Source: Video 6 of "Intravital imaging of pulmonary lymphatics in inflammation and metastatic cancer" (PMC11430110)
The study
The authors built a small suction-stabilised window to film collecting lymphatics beside pulmonary veins in the lungs of living, anaesthetised, mechanically ventilated mice, and study lymph flow and the traffic of immune cells.

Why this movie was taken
It tests an antibody that blocks the chemokine receptor Ccr7. Rosa26-mTmG mice, in which all cell membranes fluoresce (red), received bacterial LPS into the lungs to cause acute inflammation, together with either an isotype-matched control antibody or anti-Ccr7 (50 µg, same route). The red label is not specific to leukocytes or lymphatics. The frames are labelled "LPS + isotype control" (at the start) and "LPS + anti-Ccr7" (at the end), shown one after the other, not side by side. The time after LPS is not stated for this experiment; related ones were filmed at about one day. A clock is printed, apparently in h:mm:ss; it may not run continuously between the two conditions. Scale bar 50 µm.

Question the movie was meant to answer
Does blocking Ccr7 alter leukocyte traffic through lung lymphatics during inflammation, and if so, how?

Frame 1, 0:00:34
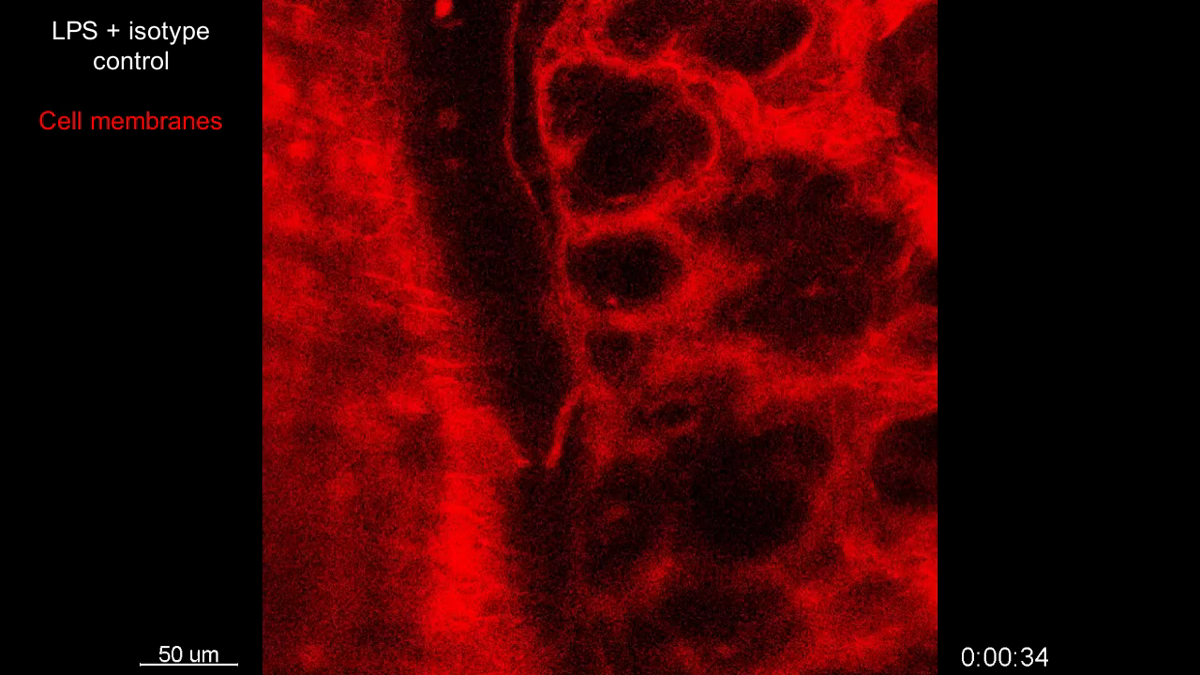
A collecting lymphatic drains the lung here, its dark lumen squeezed between what is probably the pulmonary vein, with its broad, fibrous, bright wall, and alveoli, whose membrane-labelled septa ring dark air spaces. Partway along, two thin flaps extend from opposite walls and converge on a narrow gap. They are almost certainly valve leaflets, and since leaflets taper downstream, lymph should run from the wide segment through this gap. Lung collecting lymphatics are thought to have little smooth muscle, so breathing is a likely pump, with valves preventing backflow. It need not be the only one: in the authors' companion recordings of LPS-inflamed lungs, cells still flow when the ventilator is off.

Lymph also carries immune cells to draining nodes. In other work, LPS makes dendritic cells mature and raise Ccr7, which guides them toward CCL21 made by lymphatic endothelium; T cells use the same receptor (PMC8161367). Blocking it should mainly limit entry into lymphatics, whereas cells already in the lumen could still be swept along.

In this control lung, the lumen is open and sparsely populated. One bright body near its upstream end and a couple of fainter round ones are probably leukocytes, but the membrane label cannot identify their type. The leaflets look slightly parted. One frame cannot show whether lymph or cells are moving, so this is only a starting point for the comparison.

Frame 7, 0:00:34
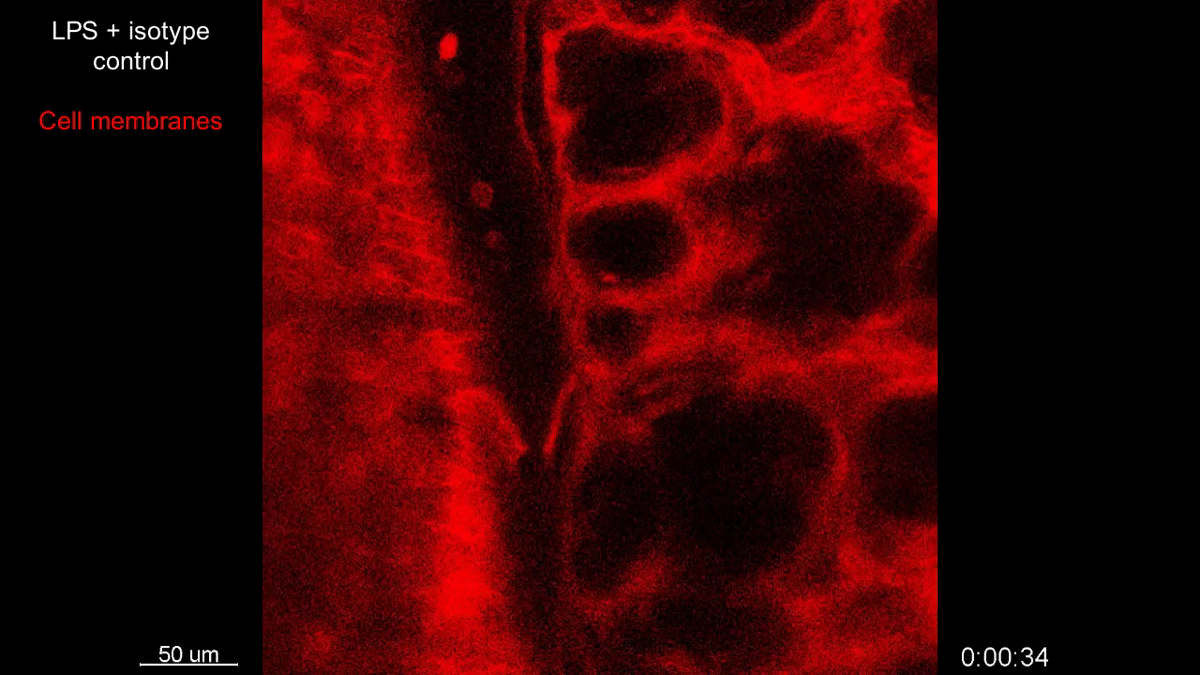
Lymph is carrying leukocytes toward the valve in this control lung, which supports the flow direction inferred from the leaflets. In about 0.4 seconds, relative to the valve, the two faint round cells advance about 45 µm while keeping nearly the same spacing, and the brighter cell advances about 25 µm. That is over 100 µm per second for the pair, far too fast for crawling; free-floating cells in shared flow would travel like this.

Transport is uneven. All three cells first advance together, then the faint pair pulls ahead while the bright cell lags. The bright cell lies closer to the vein-side wall, so slower flow there, or transient contact with endothelium, could explain its delay. The alveoli and lymphatic also shift by up to about 20 µm at the same moment, probably with ventilation, which may drive the pulses. The leaflets remain narrowly parted, and no cell has yet crossed.

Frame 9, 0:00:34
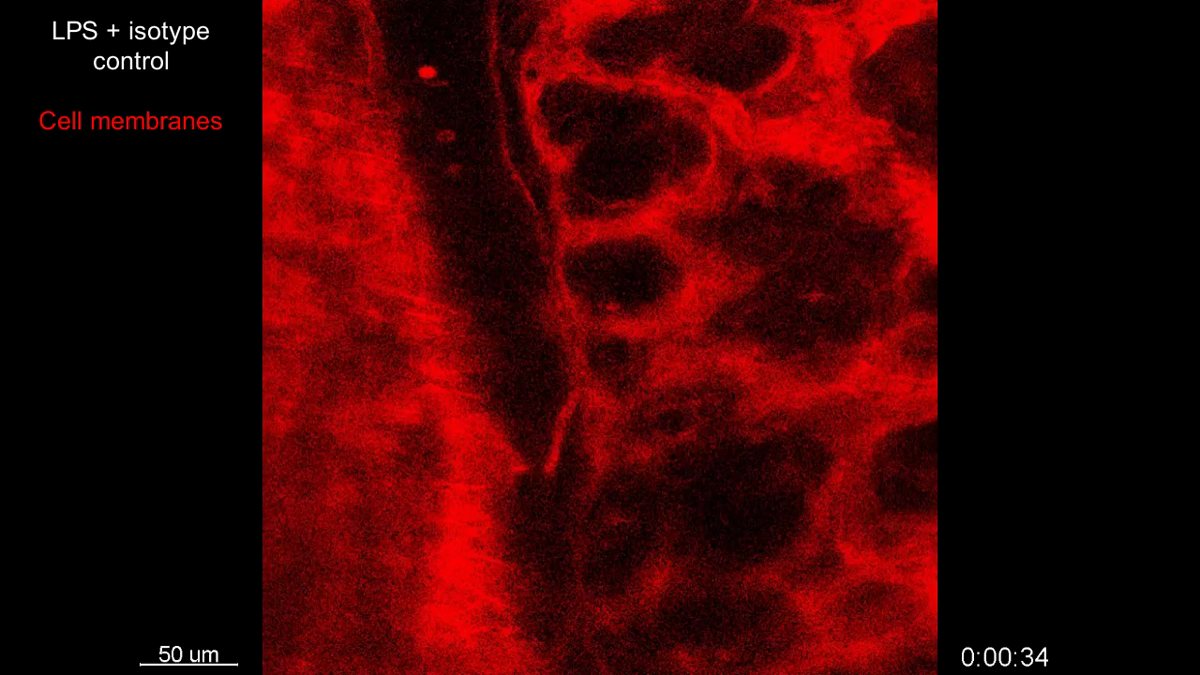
Lymph upstream of the valve has sloshed backward, so flow in this control vessel looks oscillatory. Within about 0.2 seconds the two faint cells, probably the same pair given their matching sizes and order, come to lie about 40 µm farther from the leaflet tips, undoing most of their earlier advance. The bright cell keeps almost the same distance from the valve. It may be slowed near the vein-side wall while the pair drifts passively, but all three cells look flattened here, as expected if they move fast while being scanned, so their relative positions are uncertain.

The alveoli and lymphatic wall shift in the opposite direction to the pair, so tissue motion alone cannot explain the retreat. The upstream lumen also looks somewhat wider, perhaps because ventilation is stretching and refilling this segment, though a change in optical plane could contribute. The leaflets stay close together, but whether they seal is unclear, and no cell has visibly crossed. The earlier advance therefore did not establish net forward flow.

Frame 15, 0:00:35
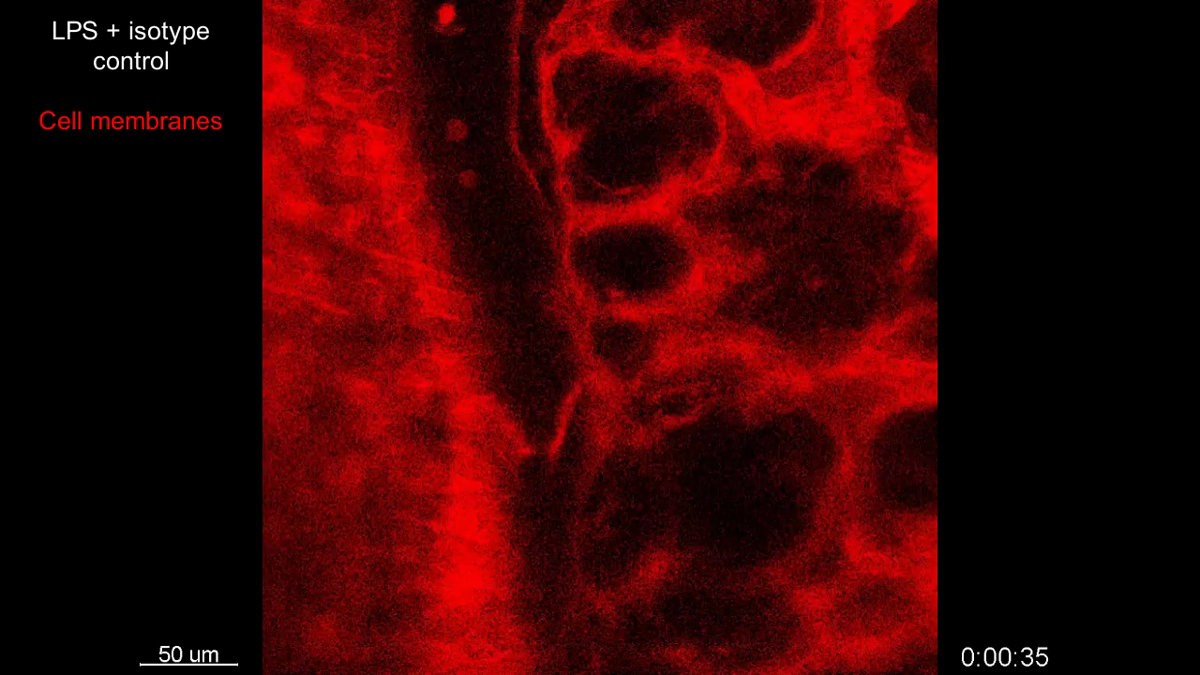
The three leukocytes in this control lymphatic return to roughly the spacing they had at the start, so they still behave as a group carried by shared lymph. Measured from the valve, the bright cell slips about 20 µm upstream, while the faint pair gains roughly 5 and 15 µm toward the leaflets and its spacing recovers from about 16 to 26 µm, close to the 20 to 23 µm seen before the last swing. The gap between the bright cell and the pair likewise recovers from about 33 to 60 µm. Most of this happens early, as the tissue shifts; later the pair stalls or slips back slightly.

The previous crowding was therefore brief, probably part real backflow and part distortion of fast-moving cells during scanning. The bright cell moves with the others, so it is not firmly held at the vein-side wall. Ventilation may be squeezing the segment and pushing lymph both ways, and cells at different depths in uneven flow could also separate. The leaflets remain closely apposed, and no cell visibly crosses. With only about one second elapsed, the movement still looks like local sloshing rather than net drainage.

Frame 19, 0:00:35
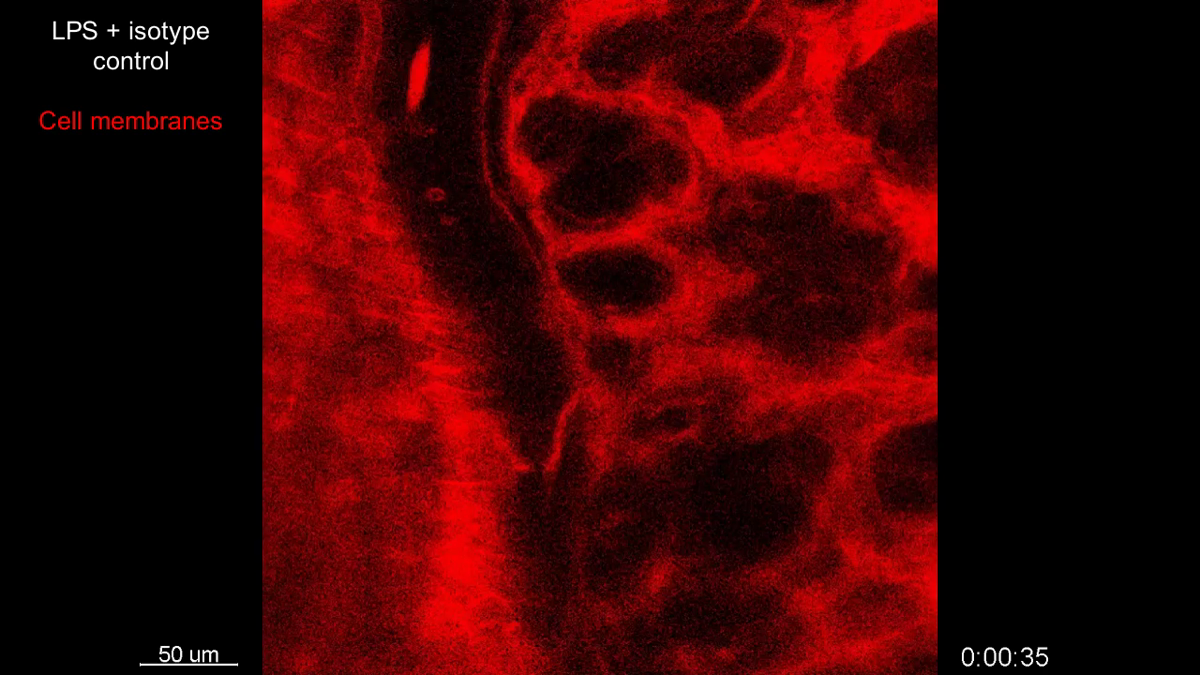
Ventilation is probably pushing lymph and leukocytes back toward the valve in this control lung, in another swing of the oscillation. All three cells jump closer to the leaflets within about 0.2 seconds, the bright cell and the trailing faint cell by about 25 µm and the leading one by about 13 µm. The upstream wall and alveoli move the same way by a smaller amount and swing toward the vein, so breathing accounts for part of this gain, and fluid flow probably for the rest.

The bright cell now appears as a streak about 35 µm long, while the faint pair looks flattened. Leukocytes are unlikely to remodel that far in a fraction of a second, so movement during scanning is the likelier cause, and it means that lymph briefly moves very fast at this phase of the breath. The pair's spacing also falls back to about 14 µm, as in the previous swing, so cell-to-cell distances are reliable only between these fast phases. The leaflets remain close together with no visible crossing.

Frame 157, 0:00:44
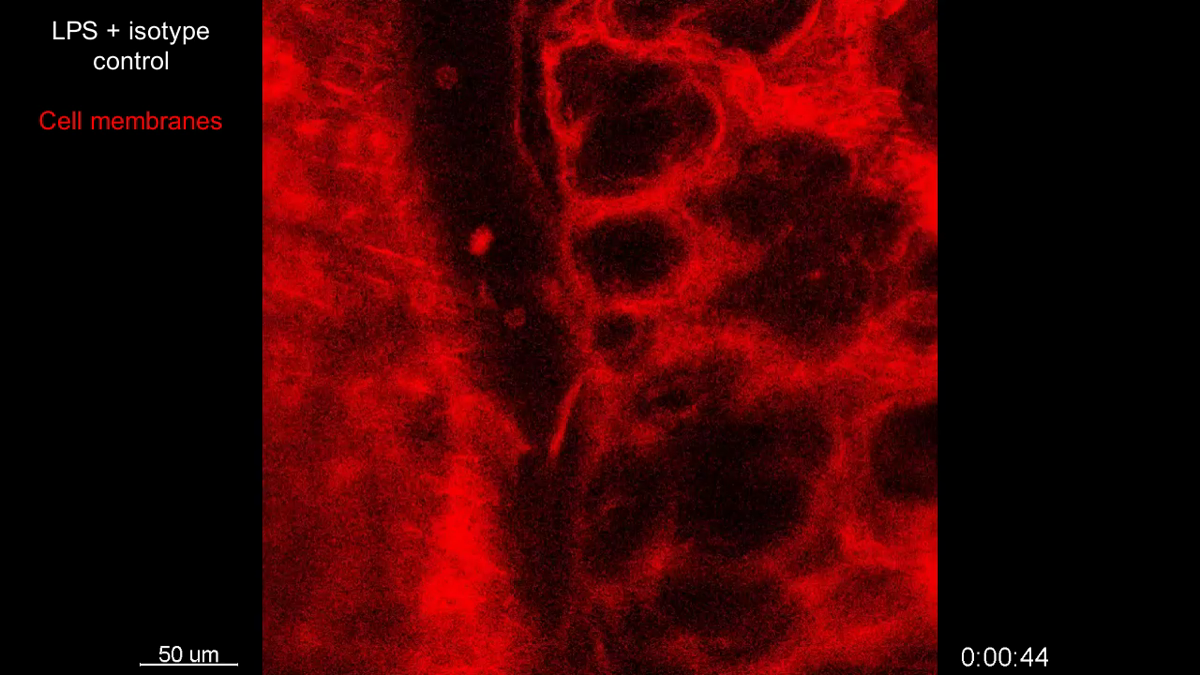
Lymph in this control lung is now making net headway toward the valve beneath the back-and-forth breathing motion. If these are the same cells, as their brightness and order suggest, then in about 9 seconds the bright leukocyte has closed from roughly 200 to 110 µm from the leaflets, and the trailing cell of the faint pair from about 140 to 70 µm. The pair has come apart: its leading cell reached about 15 µm from the leaflet tips some two seconds ago, swung back, and has since faded from view near the valve. Single swings here carry the bright cell about 40 µm, so this exceeds sloshing and revises my reading of it as only local. The gain is a slow ratchet, since over the latest breath the cells end up nearly where they started.

The cells come closest to the valve when the neighbouring alveoli look most expanded, then fall back as these shrink. Inflation probably squeezes lymph forward, though tissue shift contributes. The bright cell has also gained on the faint one, which argues further against firm wall adhesion. Another faint, rounded cell now follows well behind, so leukocytes are still arriving from upstream. No cell visibly crosses the leaflets yet.

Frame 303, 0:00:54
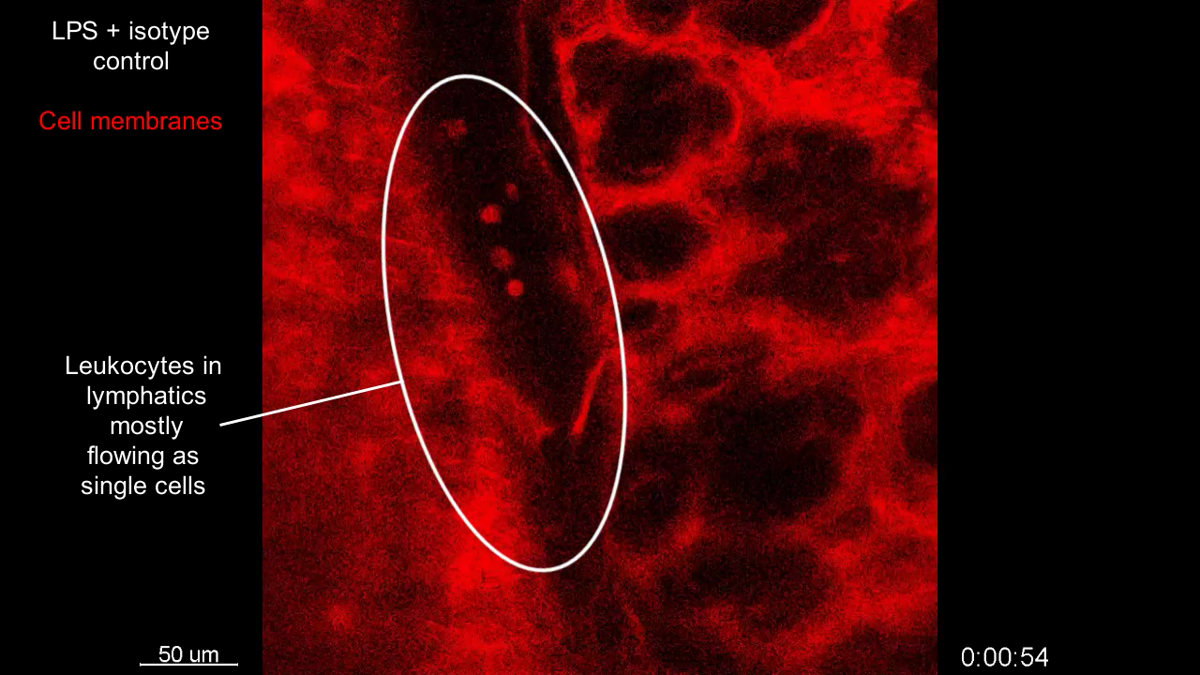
Lymph has now carried leukocytes through the valve in this control lung, so there is real net drainage beneath the sloshing. A faint round cell, probably from the original pair, lies about 50 µm beyond the leaflet tips at about 0:00:46. The bright leukocyte then swings at the gap for about two seconds, lodging between the tips and falling back just upstream; by about 0:00:49 it lies some 20 µm beyond them and stays on that side. The narrow gap therefore lets single cells through during forward swings and limits, though may not fully prevent, their return.

New leukocytes arrive behind them, mostly as separate cells. Four small, round cells now form a loose file upstream of the valve, about 15 to 22 µm apart, and a fifth, more irregular body lies farther back near the vein-side wall. Two of the arrivals abut at moments near 0:00:50 but separate again, and dark lymph now divides all four, which agrees with the authors' label of mostly single flowing cells. Their rounded shapes suit passive drift better than crawling. Over the latest breath the file moves toward the leaflets as the alveoli expand, then returns almost to its start, with the leader about 75 to 80 µm away.

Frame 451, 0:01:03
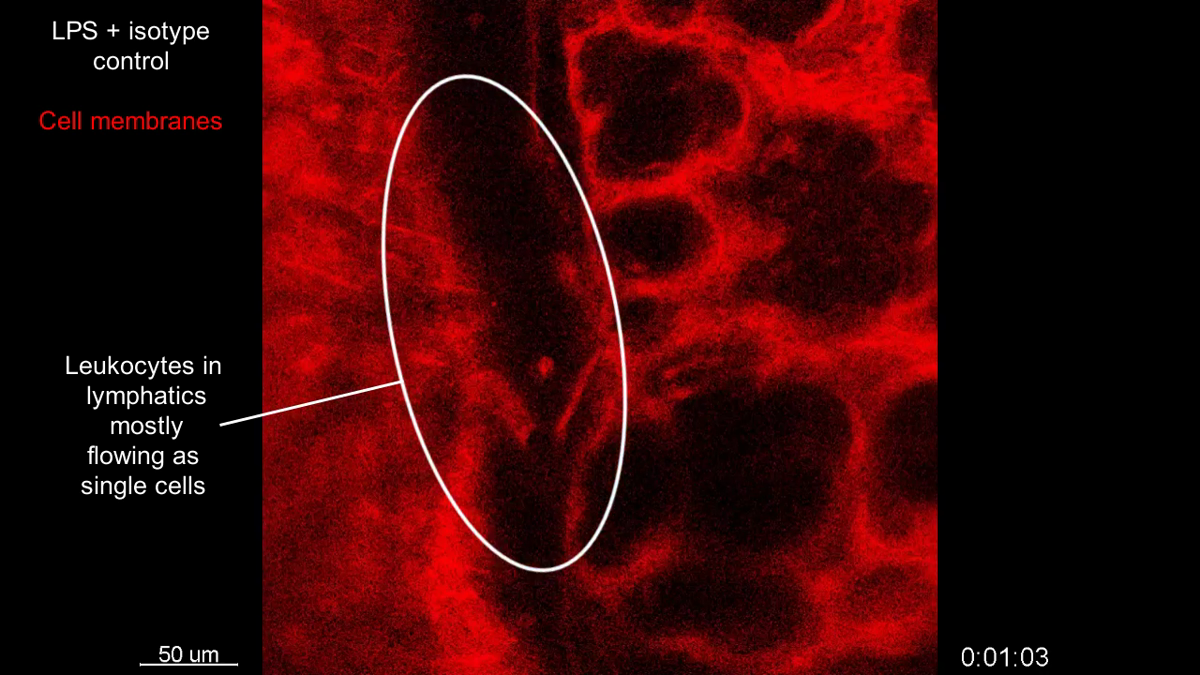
Lymph clears most of the leukocyte file downstream through the valve over these 9 seconds. At about 0:00:57 one small cell sits between the leaflet tips, and a fifth of a second later a round cell lies about 50 µm beyond them. Another bright cell stays beyond the valve from about 0:01:00 to 0:01:01. The loose group of four and the irregular body behind them are no longer in the upstream lumen, where one bright cell now lies about 35 µm from the leaflet tips and another faint one is just entering far upstream. Individual links across the gap are uncertain, because cells pass in a fraction of a second and some leave the optical plane.

Breathing still dominates each cycle: the bright cell retreats to nearly 100 µm from the leaflets, then surges forward. Its closest approach follows the fullest alveolar expansion, so the phase link I described is looser than I implied. A faint body on the alveolar-side wall barely moves meanwhile, so it is probably an adherent or wall-resident cell. Sparse, single-cell flow remains the control pattern.

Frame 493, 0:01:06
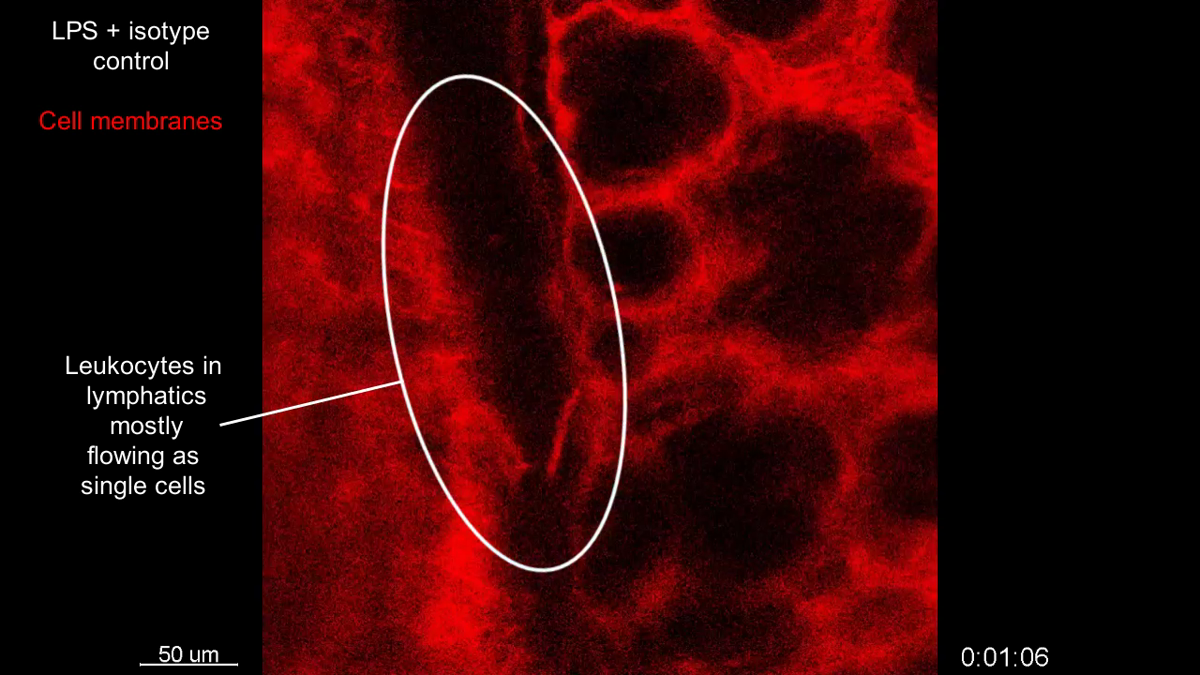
Lymph passes more leukocytes through the valve in this control lung, so net drainage continues one cell at a time. At about 0:01:04 a small body sits in the gap about 17 µm upstream of the leaflet tips, and within the next few tenths of a second two small bodies lie beyond them, roughly 30 to 35 µm downstream. One of them is probably the body from the gap, and the bright cell seen upstream a moment earlier may be the other, but it disappears between images, so that link is unsure.

One body then stays about 35 to 40 µm downstream as the tissue shifts, without returning between the leaflets, and is later lost from view. That fits a valve limiting backflow, but the tips still look slightly parted, so a complete seal is not established. The cell may have flowed on or left the optical plane.

Upstream, another faint cell appears about 115 to 125 µm from the tips and makes little net progress. Leukocytes are thus still arriving sparsely, while breathing shifts the alveoli and vessel wall.

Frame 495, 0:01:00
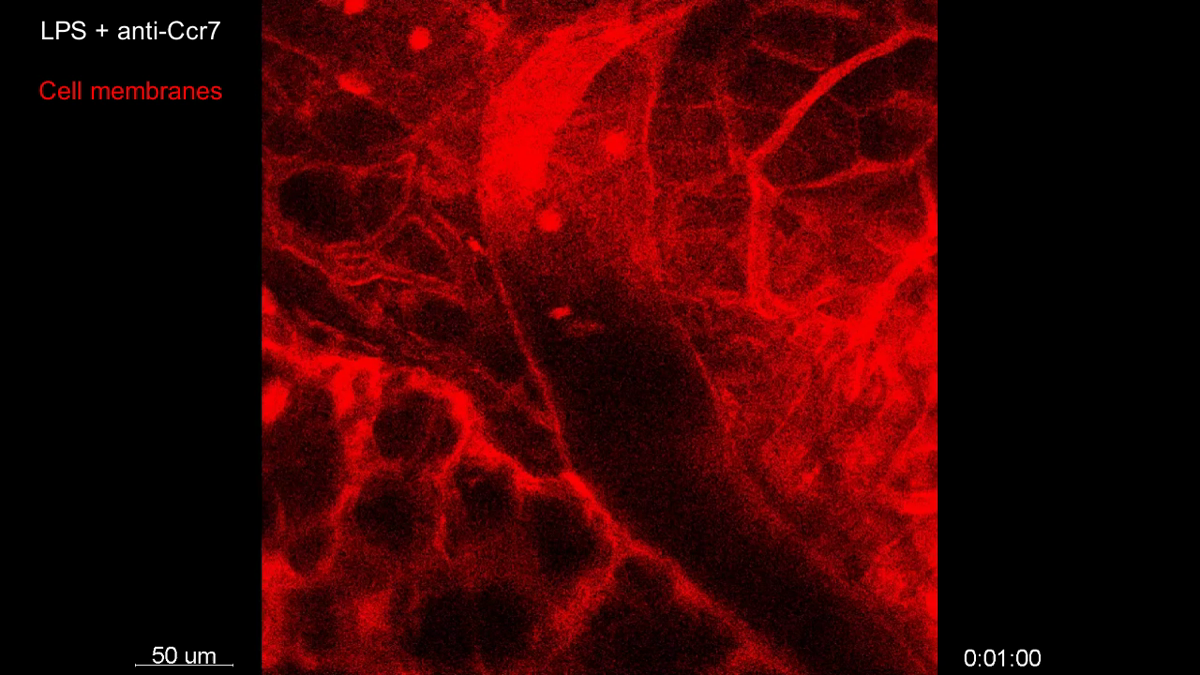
The system is now a different inflamed lung, given anti-Ccr7, so nothing here is a change in the control vessel; the clock reads earlier, which confirms a separate recording. A wide, dark channel between thin walls is probably a collecting lymphatic, with alveoli along one side. No valve is evident, so flow direction cannot yet be inferred.

Leukocytes still seem to be present despite the antibody. Two bright, round bodies about 11 µm across lie within the apparent channel outline, with a small flattened body and a fainter streak nearby, perhaps cells smeared by motion. A few other round bodies lie in tissue outside.

The most striking difference is a smooth, bright mass about 40 µm wide and over 100 µm long at one end of the channel. It could be a packed leukocyte aggregate, contrasting with the control's single cells, but vessel wall or muscle in this plane would also label brightly. If it drifts with lymph, aggregation becomes likelier; if it moves only with the tissue, wall does. One frame cannot attribute it to Ccr7 blockade.

